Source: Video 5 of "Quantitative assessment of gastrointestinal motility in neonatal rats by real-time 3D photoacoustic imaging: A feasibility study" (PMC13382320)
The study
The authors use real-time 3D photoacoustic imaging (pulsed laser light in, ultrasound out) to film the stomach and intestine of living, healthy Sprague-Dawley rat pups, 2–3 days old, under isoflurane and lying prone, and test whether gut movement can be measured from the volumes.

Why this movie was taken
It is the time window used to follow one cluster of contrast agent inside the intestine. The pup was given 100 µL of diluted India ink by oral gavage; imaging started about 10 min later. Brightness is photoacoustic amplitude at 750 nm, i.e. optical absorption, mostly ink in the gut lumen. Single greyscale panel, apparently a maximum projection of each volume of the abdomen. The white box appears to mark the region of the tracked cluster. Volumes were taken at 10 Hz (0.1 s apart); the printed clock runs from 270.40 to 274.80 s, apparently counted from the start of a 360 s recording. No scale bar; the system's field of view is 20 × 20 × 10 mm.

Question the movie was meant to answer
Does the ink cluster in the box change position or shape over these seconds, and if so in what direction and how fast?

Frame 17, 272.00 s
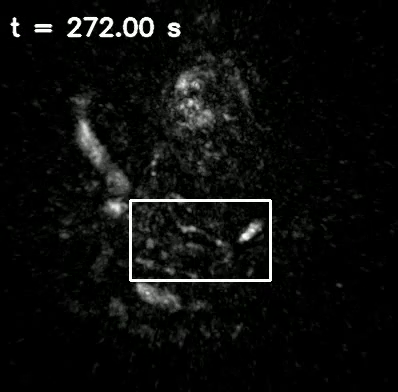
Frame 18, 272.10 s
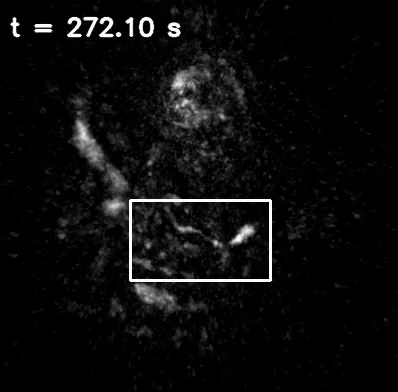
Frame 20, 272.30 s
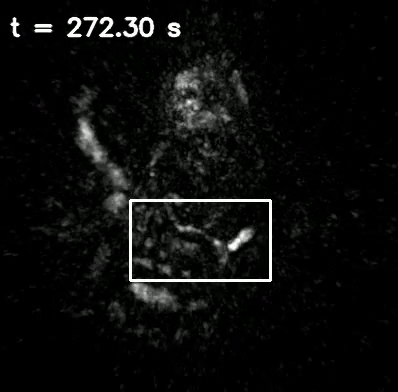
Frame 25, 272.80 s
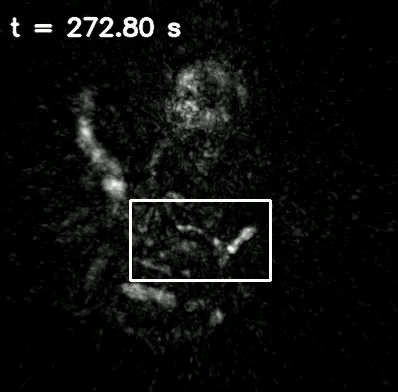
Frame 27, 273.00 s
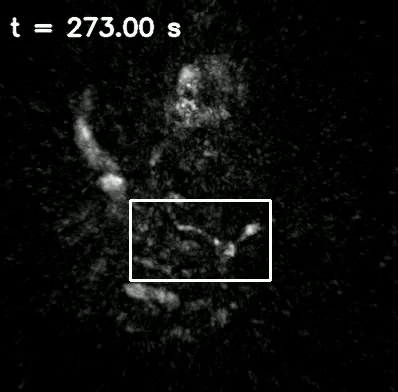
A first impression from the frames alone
Ink advances seem to start at breath recoils and then outlast them, like a ratchet. The patch holds from about 271.3 to 272.0 s, jumps inward with the shared recoil at 272.1 s, and keeps going for 0.2 s after most tissue has stopped. The bead does the same from 273.9–274.0 s, reaching the lower-margin ink by about 274.3 s. The 273.0–273.2 s advance falls near the expected intervening breath. Tissue swings back, but the ink keeps its net gain. A guess is that breath pressure helps push ink through bowel already relaxed ahead and narrowed behind, so breathing times the steps and gut tone sets their direction. Only two or three steps are available, so coincidence is a real possibility. If true, removing breathing as noise could also remove part of the transport signal.

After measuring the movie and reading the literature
Ink moves in bursts; breath link unproven
In one 4.5-second film of ink moving through a newborn rat's gut, the ink advanced after 4 of 5 breaths (3 of the 4 whose jolt was filmed in full), but once the choice of time window is allowed for this is mostly no more than chance would give, and other ink kept moving between breaths.

What the claim most needs could not be run: ink steps against breath phase over the full 360 s in registered volumes, and a changed breathing rate. The nearest tests I could run mostly came out against it.

Breathing is easy to see. Tissue outside the box jolts near frames 1, 9.5, 17.5, 27, 35 and 44-45, about every 0.9 s. Along a path following the ink, transport is stop-and-go: it advances in frames 1-7, holds in 8-17, steps in 17-20, holds, sends a pinched-off bead inward in 27-32, holds, then runs to the lower ink in 36-40. With streak motion removed, five breath cycles gain 16.7, 1.4, 15.0, 14.2 and 60.3 px. So steps follow 4 of 5 breaths, or 3 of 4 without the first, cut by the movie's start. The breath at about 271.3 s gave none.

About 102 of 108 px fall in the half-second after breaths, p about 0.02, but that window was chosen after looking. Allowing for the choice, p is 0.21-0.39 with four tissue references and 0.68-0.84 from frame 10 on. With large steps capped it is 0.026 with three references and 0.13 with the streak. The timing is suggestive only.

The mechanism fares worse. In the last run 55 of 60 px come 0.2-0.5 s after the breath, with the streak nearly still. The upper bead left by the pinch retreats outward over frames 37-44, and a deep bolus at left keeps moving between breaths. Both are, however, somewhat faster early after a breath, which leaves room for a weak influence. A neck divides the patch at frames 25-28. This fits local contraction, inferred because no wall is visible, plus a small breathing displacement. The streak is shallower than the ink, so some recoil may remain uncorrected.

In contrast-free S2, 29 breaths show no lasting coupling to content swings (p=0.46). One band did respond just after breaths (p=0.012) but not at longer gaps, and 3 px steps could be missed in the other. S3 was too coarse.

The authors plot this trajectory in Fig. 8 with pauses and backward bits, and call it peristalsis; Figs 2, 3, 6 and 10 add no breath timing, and a search for breathing words found none. MRI work treats breathing as motion to suppress. I found no breath-phased intestinal steps in print.

Judgement: real stop-and-go transport, already published; breath ratchet about 8%.

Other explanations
1. Breath-timed ratchet, about 8%. For: 4 of 5 cycles; at frame 18 the ink moves 8 px against 2.6 px of streak recoil. Against: window-corrected p 0.21-0.39, one silent breath, an outward-going bead, a bolus that does not stop between breaths, no repeat in S2.
2. Projection or depth artefact as the whole account, about 9%. For: the streak is about 1-2 mm deep, the ink about 3-5 mm, so tissue correction is imperfect; brightening can look like movement. Against: gains of 14-60 px survive recoils of 1-3 px, and the authors' 3D trajectory also advances. May explain part of the frame-18 and frame-36 steps.
3. Contractions triggered by each breath, or with a similar rhythm, about 3%: no wall visible, untestable here.

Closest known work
Nearest: PMC13382320 (source, opened): same ink and trajectory, pauses and backward steps shown; left as new is only the timing against breaths, which is unproven here. PMC11896920 (opened, passages): 3D cine-MRI of small bowel; breathing is spurious motion to suppress, scans in breath-hold; does not test whether breaths move contents. PMC11666804 (opened, passages): photoacoustic motility in rat pups with and without NEC; returned passages have no breath-timed transport. PMC3991651 (opened, passages): pendular mixing in ex vivo rat duodenum, contents moved by wall contraction with no breathing. PMC6201905 (abstract opening only): abdominal motion from respiration and peristalsis. PMC12749403 (abstract opening only): respiration and net cerebrospinal fluid flow, an analogy. Seven searches of open titles and abstracts found no breath-phased intestinal steps.

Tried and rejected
Not runnable: 3D registration, phase test over the full 360 s at 10 Hz, altered or ventilated breathing. Whole-region phase correlation locked on to the fixed box edges, so local template tracking was used. The bottom loop hit the search limit at frames 34-36 and was dropped as reference. S3 path kymograph shows repeated ink visits, but folding power is at most 0.14. S2: displacement across breaths 1.95 px vs 1.91 px in shifted windows, p=0.46; second band p=0.012 just after the breath, which goes against a clean null, but 0.16 and 0.52 with longer gaps, as unfinished recoil would give. Injected steps were detected at 2 px in the second band but only p=0.064 at 3 px in the first, so S2 excludes only larger steps; it is also without ink and with slower breathing.

